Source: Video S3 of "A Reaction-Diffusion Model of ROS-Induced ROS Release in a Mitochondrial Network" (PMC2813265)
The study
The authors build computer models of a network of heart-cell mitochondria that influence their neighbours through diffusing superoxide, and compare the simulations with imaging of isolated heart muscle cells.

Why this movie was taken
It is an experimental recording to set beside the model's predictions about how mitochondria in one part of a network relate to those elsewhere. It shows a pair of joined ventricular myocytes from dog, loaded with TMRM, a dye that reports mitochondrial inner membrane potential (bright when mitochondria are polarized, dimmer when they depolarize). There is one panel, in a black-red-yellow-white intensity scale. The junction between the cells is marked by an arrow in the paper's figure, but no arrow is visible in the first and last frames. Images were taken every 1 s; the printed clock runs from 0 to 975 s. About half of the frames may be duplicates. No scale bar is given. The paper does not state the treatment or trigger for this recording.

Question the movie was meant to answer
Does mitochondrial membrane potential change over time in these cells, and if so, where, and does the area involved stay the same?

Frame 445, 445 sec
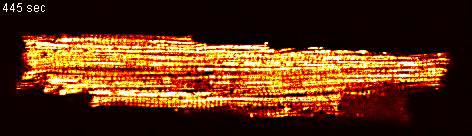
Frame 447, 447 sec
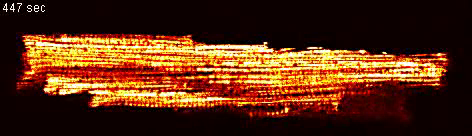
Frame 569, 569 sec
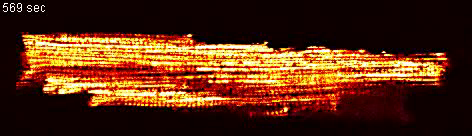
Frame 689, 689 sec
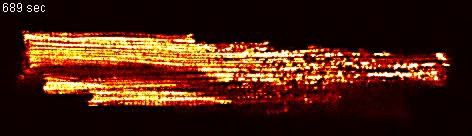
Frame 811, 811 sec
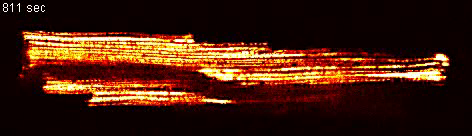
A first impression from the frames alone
The short 34 s interval gives a small loss, which suggests a refractory inner network. After the first wide loss, starts logged in the notes are 545, 598, 632, 685, 730, 781, 834, 901 and 953 s. The only small, brief loss among them (632 s) follows the shortest interval, 34 s. Every interval of about 45 s or more gives a wide loss. Inference: after a wide failure the inner mitochondria may stay inexcitable longer than the outer third, so an early trigger stays local. The long pause of about 70 s before 460 s still ended in a small loss, so a long interval is not sufficient and the substrate must also have changed by 545 s. The refractory reading rests on one short interval.

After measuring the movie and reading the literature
One early mitochondrial failure stays in its corner
In one dog heart cell, one of nine mitochondrial voltage failures that followed the first cell-wide or later wide mode stayed in the outer end; it came after the shortest gap (34 s), but one event cannot show that the gap was the cause.

In this pair of dog heart cells, mitochondria at the free end of the right-hand cell repeatedly lose and regain membrane potential. The first reader noticed that, after losses had begun to sweep widely, one at 632 s stayed small, and that it followed the shortest interval.

The observation holds, as 1 event of 9 from 546 s on. Eight of the nine reach x=208-220 and last 16-18 s; the 632 s loss stops near x=340, lasts 8 s and takes almost no inner area (56 px against 732-1824). It began 34 s after the previous onset; the other intervals after 546 s are 44-66 s. The neighbouring cell is steady then, so focus or lamp changes do not explain it.

It is a failed spread. The tip fires with usual timing, then the loss fades inward: 39% deep at x 340-390, 19% at 300-340, 7% at 260-300. The affected pixels resemble the earlier small loss at 498 s more than the preceding wide one. The cell briefly returned to its old territory.

Refractoriness is not established. The decisive test, a second trigger at set delays, cannot be run here, and the substitutes do not support it. Among eight wide events neither spread delay (p=0.18) nor reach (p=0.94) depends on interval. Inner mitochondria had regained their full dye signal before 632 s, more fully than before the five or more later losses that did spread, and earlier than the tip. Any refractory state must lie in something not imaged (inference). Before 546 s losses were small after every interval from 12 to 90 s, including three of 68 s or more, so the state of the network matters at least as much. One small event among eight intervals falls on the shortest with chance 1 in 8. In favour stand only that coincidence and the full spread 53 s later. A chance failure in a network newly able to spread is at least as likely. A fast small cluster, as in published size-frequency relations, is a third possibility, though the 53 s pause after the small loss speaks against it.

The paper describes growth of the oscillating area to the cell border and shows cycles 1, 11 and 14. I found no mention of a retreat. Its 14th-cycle panel looks later than my 14th event, so our counts may not align. What is left as new is small: recruitment reversed for one beat in one cell. The other movies cannot test it.

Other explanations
1. Chance failure near threshold, in a network that had supported wide spread for only two cycles, about 40%. For: single failure; the following 6 events all spread; small events at all earlier intervals, so the substrate matters; slow fall in spread delay with event order. Against: the failure falls on the shortest interval.
2. A small outer cluster beating faster and briefly uncoupled, so size and interval share a cause, about 25%. For: 9 of 12 small-mode intervals are 12-36 s and larger clusters have lower frequency in print. Against: the interval after the small event is 53 s, and no separate inner loss appears near 650 s.
3. Focus, motion or display artefact, under 5%. Against: the left cell is steady at 632 s and the loss is patchy with the usual recovery.

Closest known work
Nearest: PMC2813265 (opened), same recording; reports growth of the oscillating area. Left as new: one reversal of that growth, at 632 s.
PMC4151091 (opened in passages): cardiac clusters whose frequency falls with size, with 50-65 s periods; no failed spread in a single train found in the passages read.
PMC7077512 (opened in passages): inverse size-frequency relation in guinea pig; no interval-dependent spread found in the passages read.
PMC7519669 (opened in passages): model in which scavenging depletion governs spread; no refractory passage returned.
PMC9852550 (opened in passages): asynchronous cluster oscillations after ischaemia; refractoriness there concerns tissue electrophysiology.
Nivala 2011, Yang 2010 and Kurz 2010 are leads not returned by my searches, so untested.

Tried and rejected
Focus or brightness artefact at 632 s: rejected. Inner dimming at 812 and 866 s as short-interval wide losses that would refute refractoriness: pixel patterns do not match. Incomplete inner repolarization before 632 s: rejected. Slower spread or shorter reach after shorter intervals in wide mode: not significant. Separate inner beat near 650 s: absent. Matching my 14th event to the paper's 14th cycle: withdrawn. Literature on a mitochondrial refractory period: nothing direct in the open corpus.

